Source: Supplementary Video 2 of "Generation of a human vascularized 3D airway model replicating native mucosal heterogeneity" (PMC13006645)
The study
The authors describe how to build a tri-culture in which primary human airway epithelial cells grow on a fibrin hydrogel containing endothelial and stromal cells. It is kept at air-liquid interface for 28 days.

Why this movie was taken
It is the high-speed recording used for ciliary beating frequency analysis of a 4-week culture. The sample lies upside down in medium on a coverslip and is viewed through an inverted brightfield microscope (60x objective, 32 °C, recorded at 224 fps). There is no fluorescent marker. Panel A (left): brightfield live imaging with a clock, probably h:min:s:frame; whether playback is real time is not stated. Panel B (right): colour map of frequency per pixel, calculated by Fourier analysis of intensity oscillations (blue 1 Hz to red 20 Hz). Black is not explained, probably pixels without signal. Scale bar 20 µm. Airway region of the donor cells is not stated for this movie.

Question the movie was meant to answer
What motion is there at the surface of the culture, and how is its frequency distributed across the field?

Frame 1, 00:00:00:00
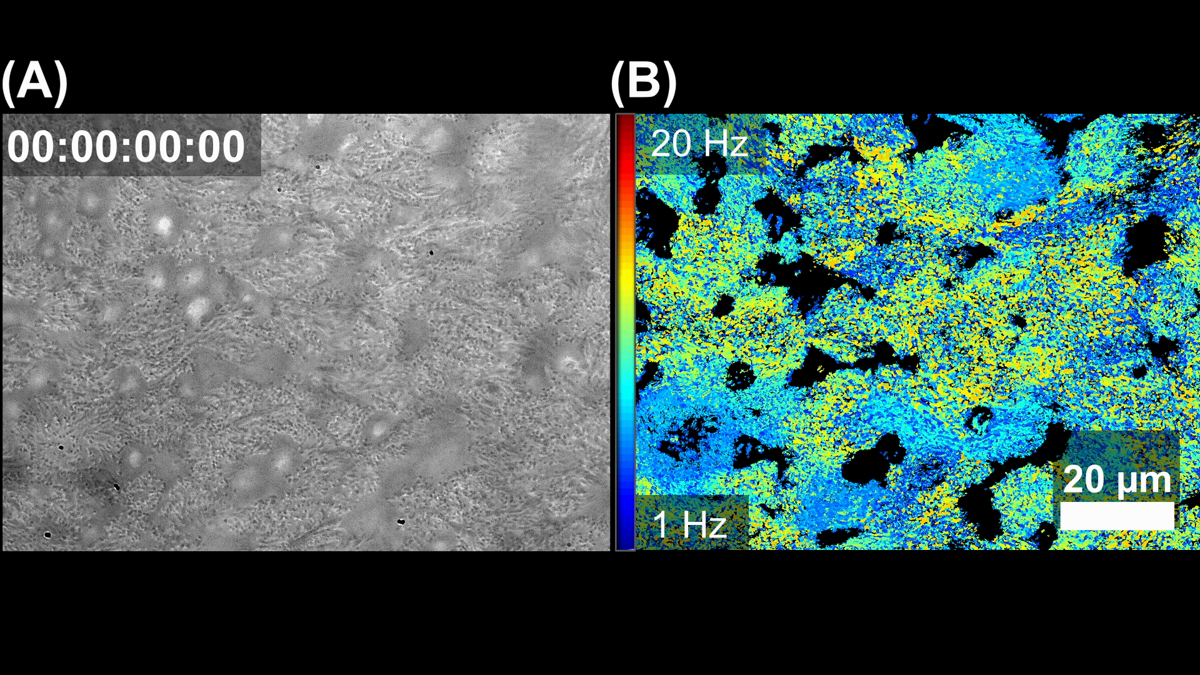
Multiciliated cells crowd the surface of this airway epithelium, each normally carrying a couple of hundred motile cilia. In each cilium, dynein motors burn ATP to slide microtubule doublets and bend the shaft. In the airway, the coordinated strokes sweep along mucus made by secretory cells, while basal cells renew the layer. Here the endothelial and stromal cells lie in the fibrin gel beneath, out of view, and the recording asks how fast the cilia beat and whether neighbours agree.

After four weeks the culture looks extensively ciliated: fine dots, probably cilia seen nearly end-on, and short streaks, probably shafts lying sideways, cover most of the surface. Smooth patches between them are probably secretory or other non-ciliated cell tops, and the blurred bright bodies may be bulging cells or mucus.

One still cannot show beating, but the map, computed from the recording, finds oscillation over about 85% of the field, nearly all between 5 and 14 Hz. Some patches one to a few cells wide share a slow rhythm of roughly 6–8 Hz; elsewhere pixels of about 9–13 Hz dominate, finely mixed with slower ones, and few pixels lie at 8–9 Hz. That could be real variation, or a cilium crossing a pixel twice per cycle. Gaps without signal probably mark cells lacking moving cilia.

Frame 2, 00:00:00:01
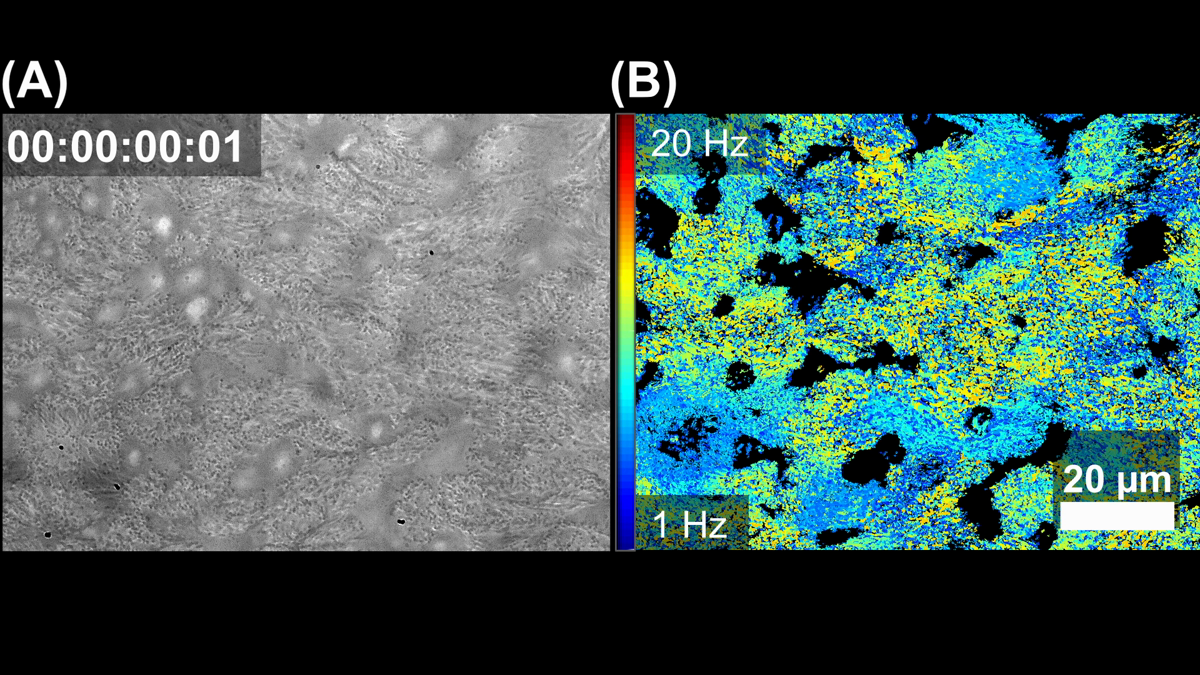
The cilia are beating: between these two frames their arrays rearrange across almost the whole surface, while the rounded bodies beneath stay put. The movement therefore belongs to the cilia, not to drifting cells. Near the elongated bright body, cilia that appeared mostly as dots now lie partly as parallel streaks, and elsewhere streaks give way to dots. Dynein-driven bending probably tips shafts from nearly end-on to sideways and carries them in and out of focus. Neighbouring groups show different postures, so the field is not beating in one common phase, although streaks align locally.

If one count is a single 224 fps exposure (4.5 ms), a 5–13 Hz cilium would complete only 2–6% of its cycle, so this much change suggests fast strokes or a longer step. Two postures cannot give stroke direction or rate.

Some smooth patches have changed outline, so not all need be non-ciliated cells as I suggested; cilia may have swept out of focus there.

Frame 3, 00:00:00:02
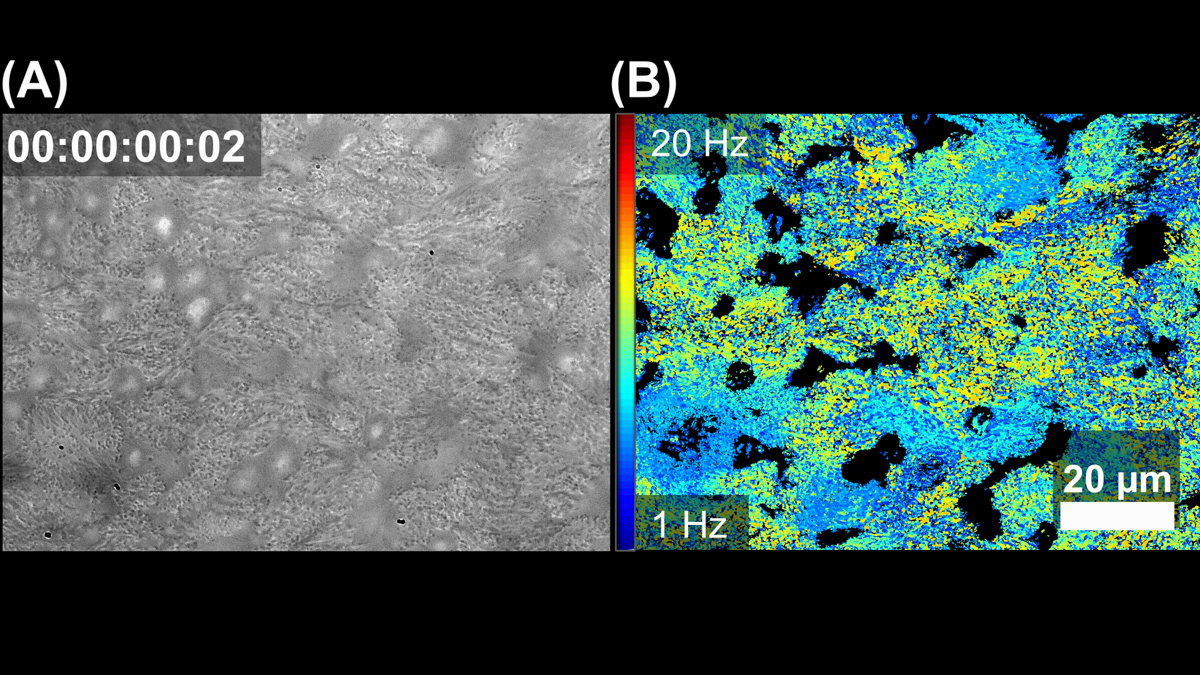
The ciliated cells keep beating, and the cilia have taken a third set of postures. Below the elongated bright body, a cluster of dots has given way to short rows and streaks, while farther toward the middle some streaked areas now show mostly dots. The bright bodies have again barely moved.

Near the centre, two smooth patches that were veiled by blurred texture are now clearly bare, and they roughly match small gaps in the frequency map. They are probably non-ciliated cell tops, with cilia from neighbouring cells sweeping over them at some phases. That would explain why smooth outlines change while the mapped gaps stay smaller, although cilia out of focus could look similar.

Hardly any shaft can be followed from one frame to the next. In airway cilia the recovery stroke is usually slower, so within 4.5 ms many should still be traceable. A longer step between these frames therefore seems likelier, and stroke direction remains unreadable.

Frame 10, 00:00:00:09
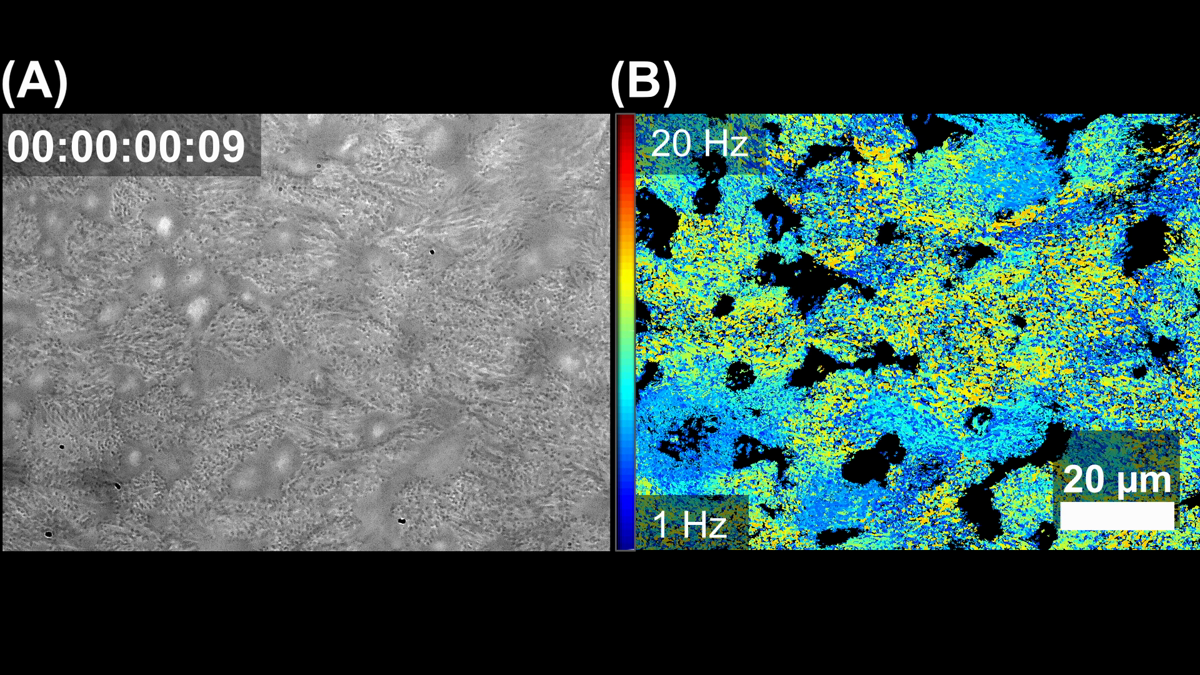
The cilia keep beating, and they swing back and forth along roughly the same local line. To the right of the elongated bright body, a bundle of parallel shafts forms, loosens into dots and short streaks, and now lies flat again along a similar axis. This suggests the cells hold a stable beat axis. In airway epithelium, oriented basal bodies set that axis. The bundle spans some 15–20 µm, while an airway cilium is about 7 µm, so several rows, probably on neighbouring cells, lean together. Other groups are still dotted, so the agreement is local.

Around the smooth patch near the centre, shafts now fan along the rim while the middle stays bare. This supports a non-ciliated top that its neighbours' cilia brush over.

Seven single exposures would last only 31 ms, less than one beat, yet the bundle comes back within a couple of counts. If the counts are ordinary video frames, this interval is about a quarter second, or one to three beats.

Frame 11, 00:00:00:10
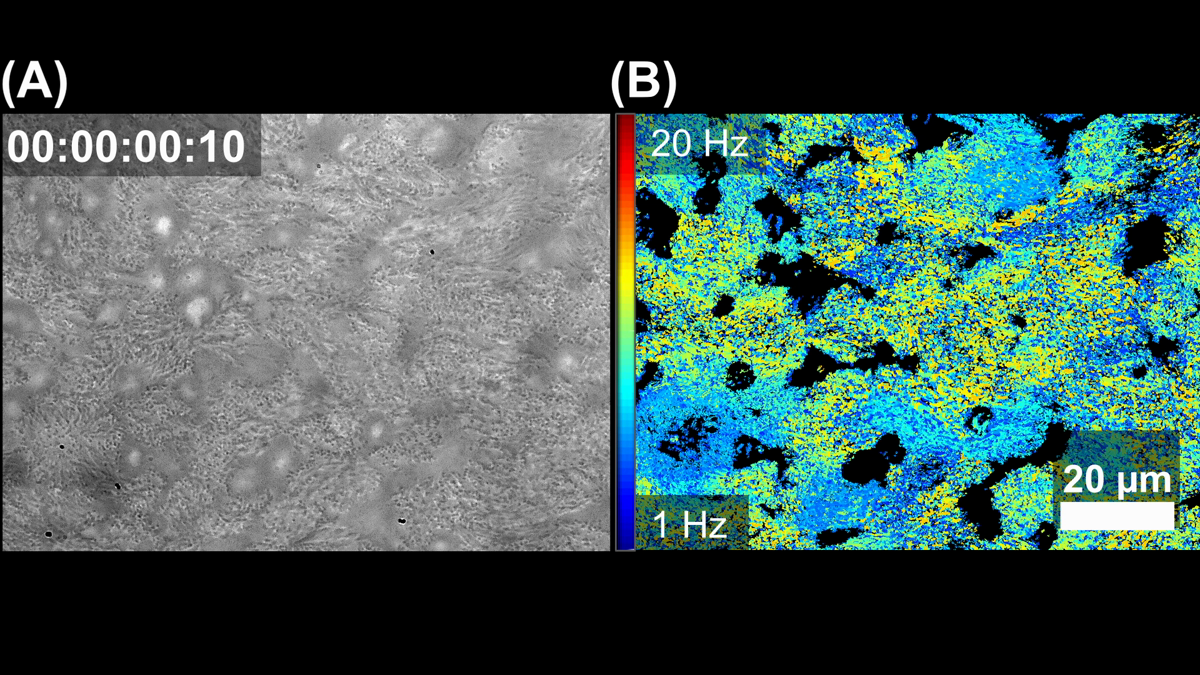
The ciliated cells beat on, and neighbouring groups trade postures while the cell bodies stay put. The bundle that lay flat to the right of the elongated bright body has broken into shorter streaks and dots. A cell below the bright-body cluster does the reverse: its dotted cilia have become parallel shafts, some reaching over the adjoining smooth patch. That patch falls roughly on a gap in the frequency map, as expected if its own cell lacks moving cilia and only its margin is brushed.

To the left of the central bare patch, a rounded body with a smooth surround has come into view where texture covered it before. The map shows oscillation there, so a static bare top is unlikely. Probably cilia, its own or its neighbours', have swung aside or out of focus. Smoothness in one frame is therefore weak evidence of a non-ciliated cell; the combination with a mapped gap is stronger.

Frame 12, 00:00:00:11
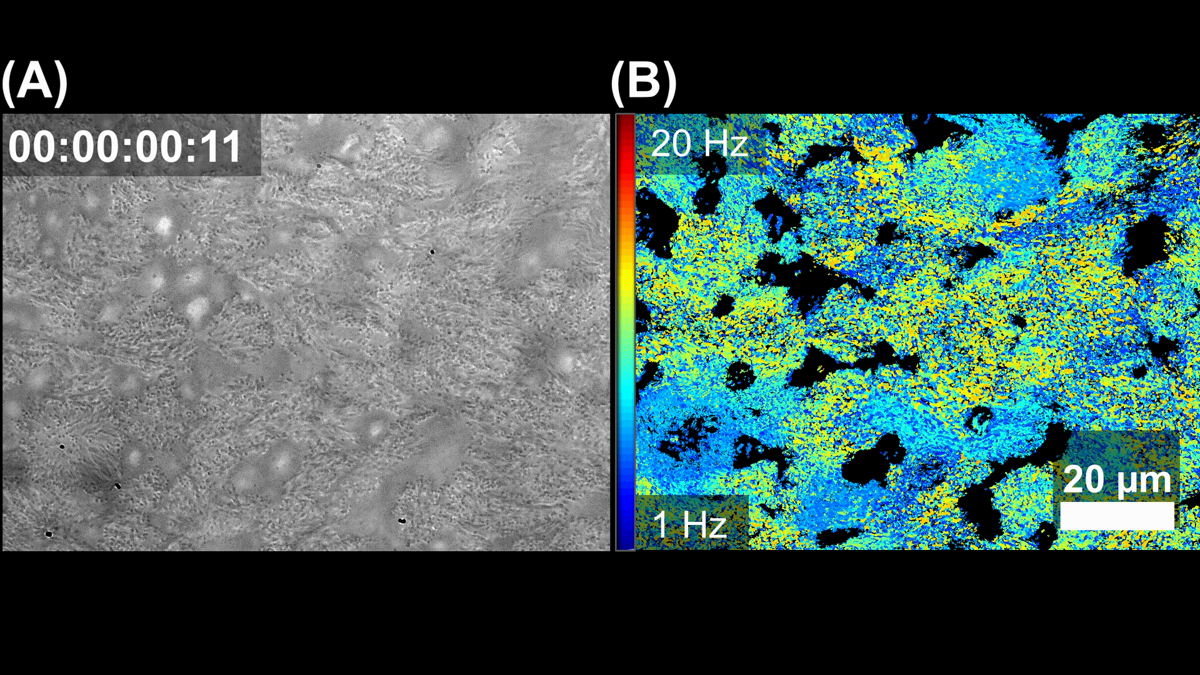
Individual multiciliated cells seem to move their cilia as a unit. Just below the rounded body near the centre, a patch about 10 µm across, roughly one cell, has gone from faint streaks to densely packed dots, as if most of its cilia had come upright together. The cilia now edge in on the smooth surround that opened one count ago, which supports the idea that they had only swung aside or out of focus. Such within-cell agreement is usually attributed to shared basal-body orientation and to coupling through the fluid.

The bare patch beside this cell stays smooth while its surroundings rearrange. It lies roughly on the elongated central gap in the frequency map, so it remains a good candidate for a non-ciliated top.

Below and to the right of the elongated bright body, the cilia have turned from blurred streaks into sharp dots and short curved rows, with parallel shafts only at the edge. The bundle has therefore not simply flattened again, and cilia there are in mixed postures.

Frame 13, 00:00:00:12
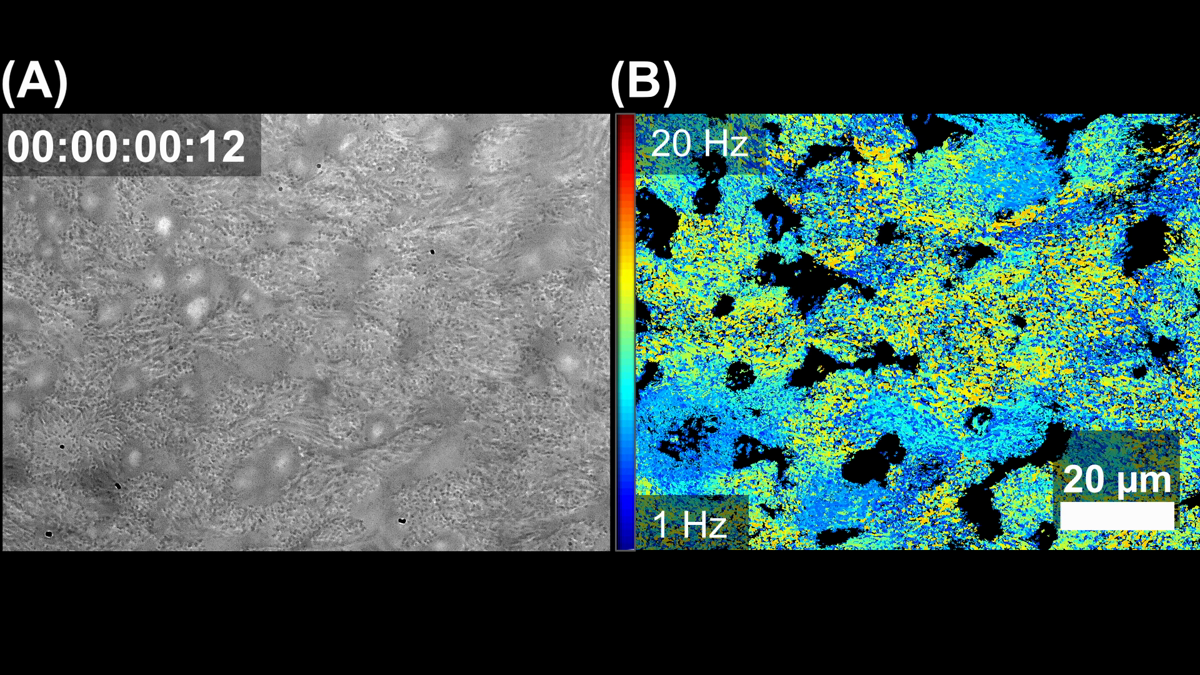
The multiciliated cell below the rounded body near the centre has begun to lose the upright posture it reached one count ago. Its dense dots have thinned and partly given way to short streaks, and the smooth surround of the rounded body has partly reopened. Opening, closing and reopening within three counts fits cilia swinging over a surface, although counts this coarse cannot tell how many beats were missed.

Up and to the right of the centre, cilia now lie as long, nearly parallel shafts over roughly 15 µm, so probably several cells lean together along one oblique axis. The frequency map is streaked in a similar direction there, as expected if shafts repeatedly sweep the same tracks. Next to the bright elongated body, cilia remain mostly dotted, so agreement is still local.

Beside these shafts, a smooth area about one cell wide has cleared. The map shows oscillation over most of it, so its cilia have probably swung aside or out of focus, whereas the bare patch on the central mapped gap persists.

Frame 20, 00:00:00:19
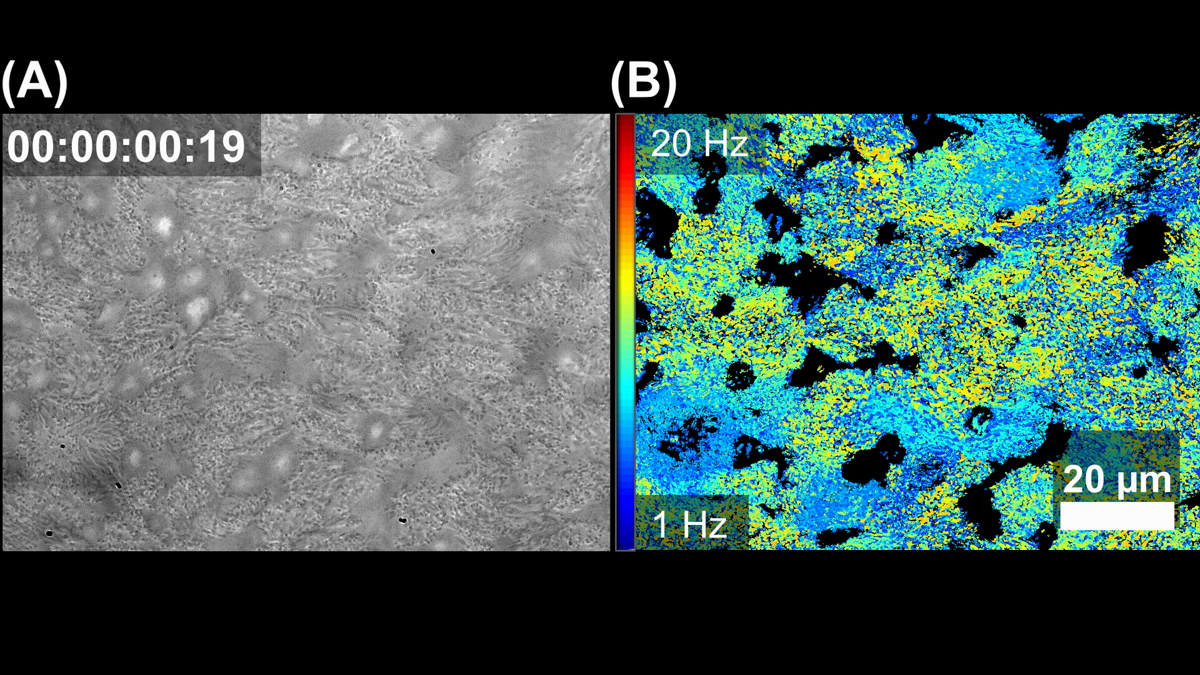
The cilia repeat their swings over the same ground, as expected of beating rather than one-off rearrangement. The one-cell-wide smooth area up and to the right of the centre fills with texture and clears again at least twice by clock 19, while the rounded body at its edge stays put. This strengthens the view that its cilia, or its neighbours', swing aside or out of focus. By contrast, the bare patch on the central mapped gap stays largely smooth throughout, so it probably lacks moving cilia.

Higher up, below a bright oval body near the top edge, cilia go from dots to curved parallel shafts, back to dots, and now lie as shafts again along a similar axis. Their arrangement has so far resembled itself most closely every four counts, so this group seems to keep a stable axis and a steady rhythm, although other areas take these postures at different counts. Stroke direction cannot be read, and turning four counts into a frequency needs the playback speed, which is still unknown.

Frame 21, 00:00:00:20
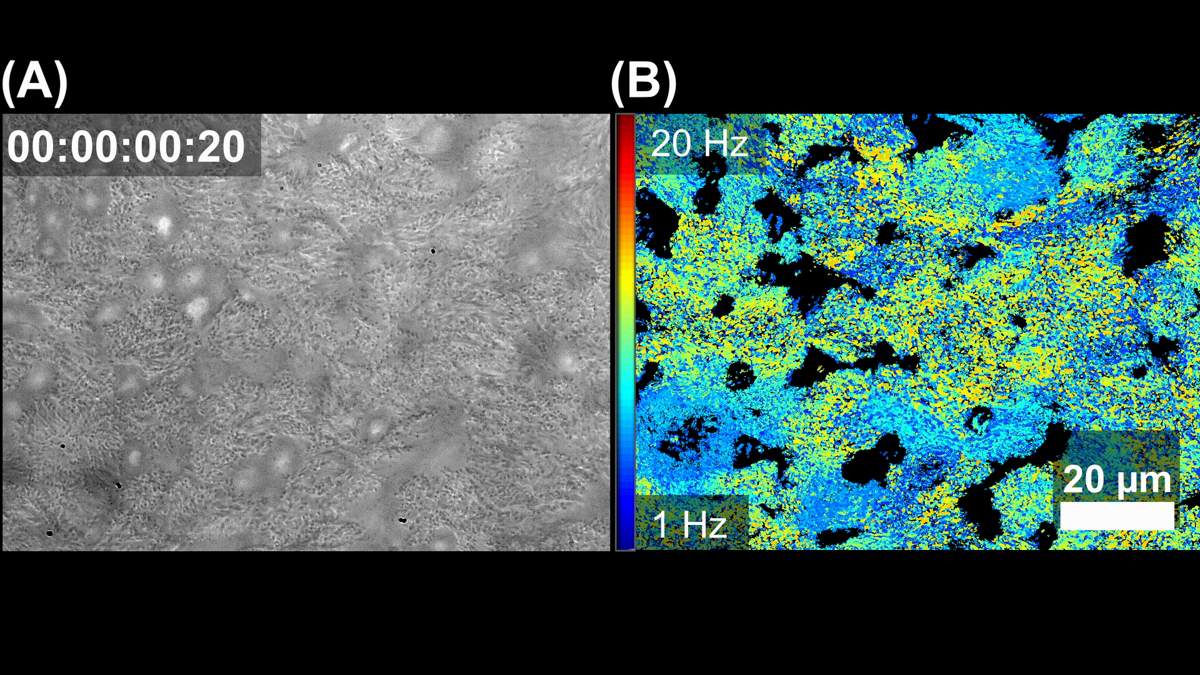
The cilia swing on, and neighbouring groups exchange postures within a single count. Below the bright oval body near the top edge, the curved shafts have broken up into dots and short bristles. Just beneath that group, blurred cilia have become oblique parallel shafts, along much the same axis they lay on at clock 12. This return suggests the cells there keep a fixed beat axis, and the frequency map is streaked in a similar direction.

Below the elongated bright body, flat shafts have given way to dense dots across about one cell, so that cell's cilia have probably come upright together. The smooth patch just below them, on the central mapped gap, remains bare even as its upper border switches from shafts to dots.

Adjacent groups in opposite postures could reflect a metachronal wave, in which neighbours beat with a steady delay. So far, however, the group below the oval body repeats best every four counts and the oblique group beneath it every three. That favours separate rhythms for these two, although counts this coarse may skip beats and no wavefront can be followed.

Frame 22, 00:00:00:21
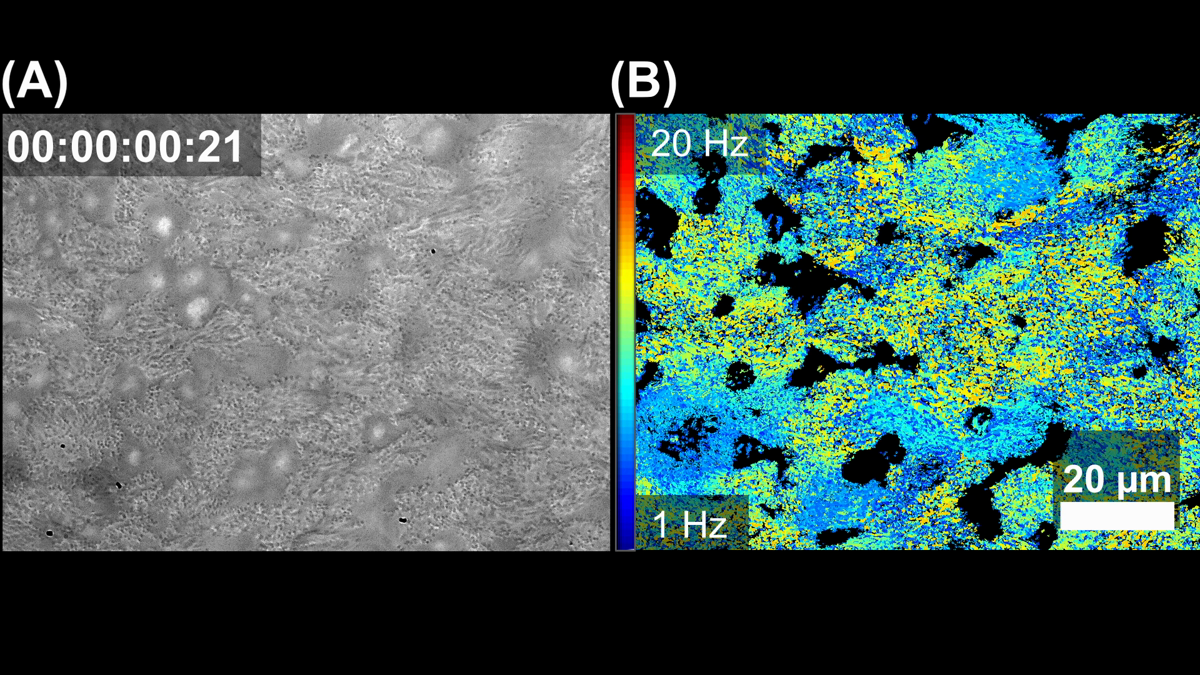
The cell just below the elongated bright body has tipped its cilia over again. They lay flat, came upright as dense dots at clock 20, and are now parallel shafts along the upper rim of the bare patch. A cilium may lie flat on both sides of upright, so flat–upright–flat could be half a beat or a whole one. The map gives this cell mostly about 10–12 Hz. At ordinary video rates of 24–30 counts per second, two counts (67–83 ms) would then be most of one whole beat. Its postures so far also resemble each other after two and seven counts but not after four, which argues against a beat twice as slow.

Up and to the right of the centre, the oblique shafts have not reversed but look sharper and longer. Neighbouring groups therefore still differ in timing or posture.

Near the centre, two smooth areas with rounded bodies have cleared where texture lay one count ago. The map shows oscillation over most of that surface, so cilia have probably swung aside or out of focus again.

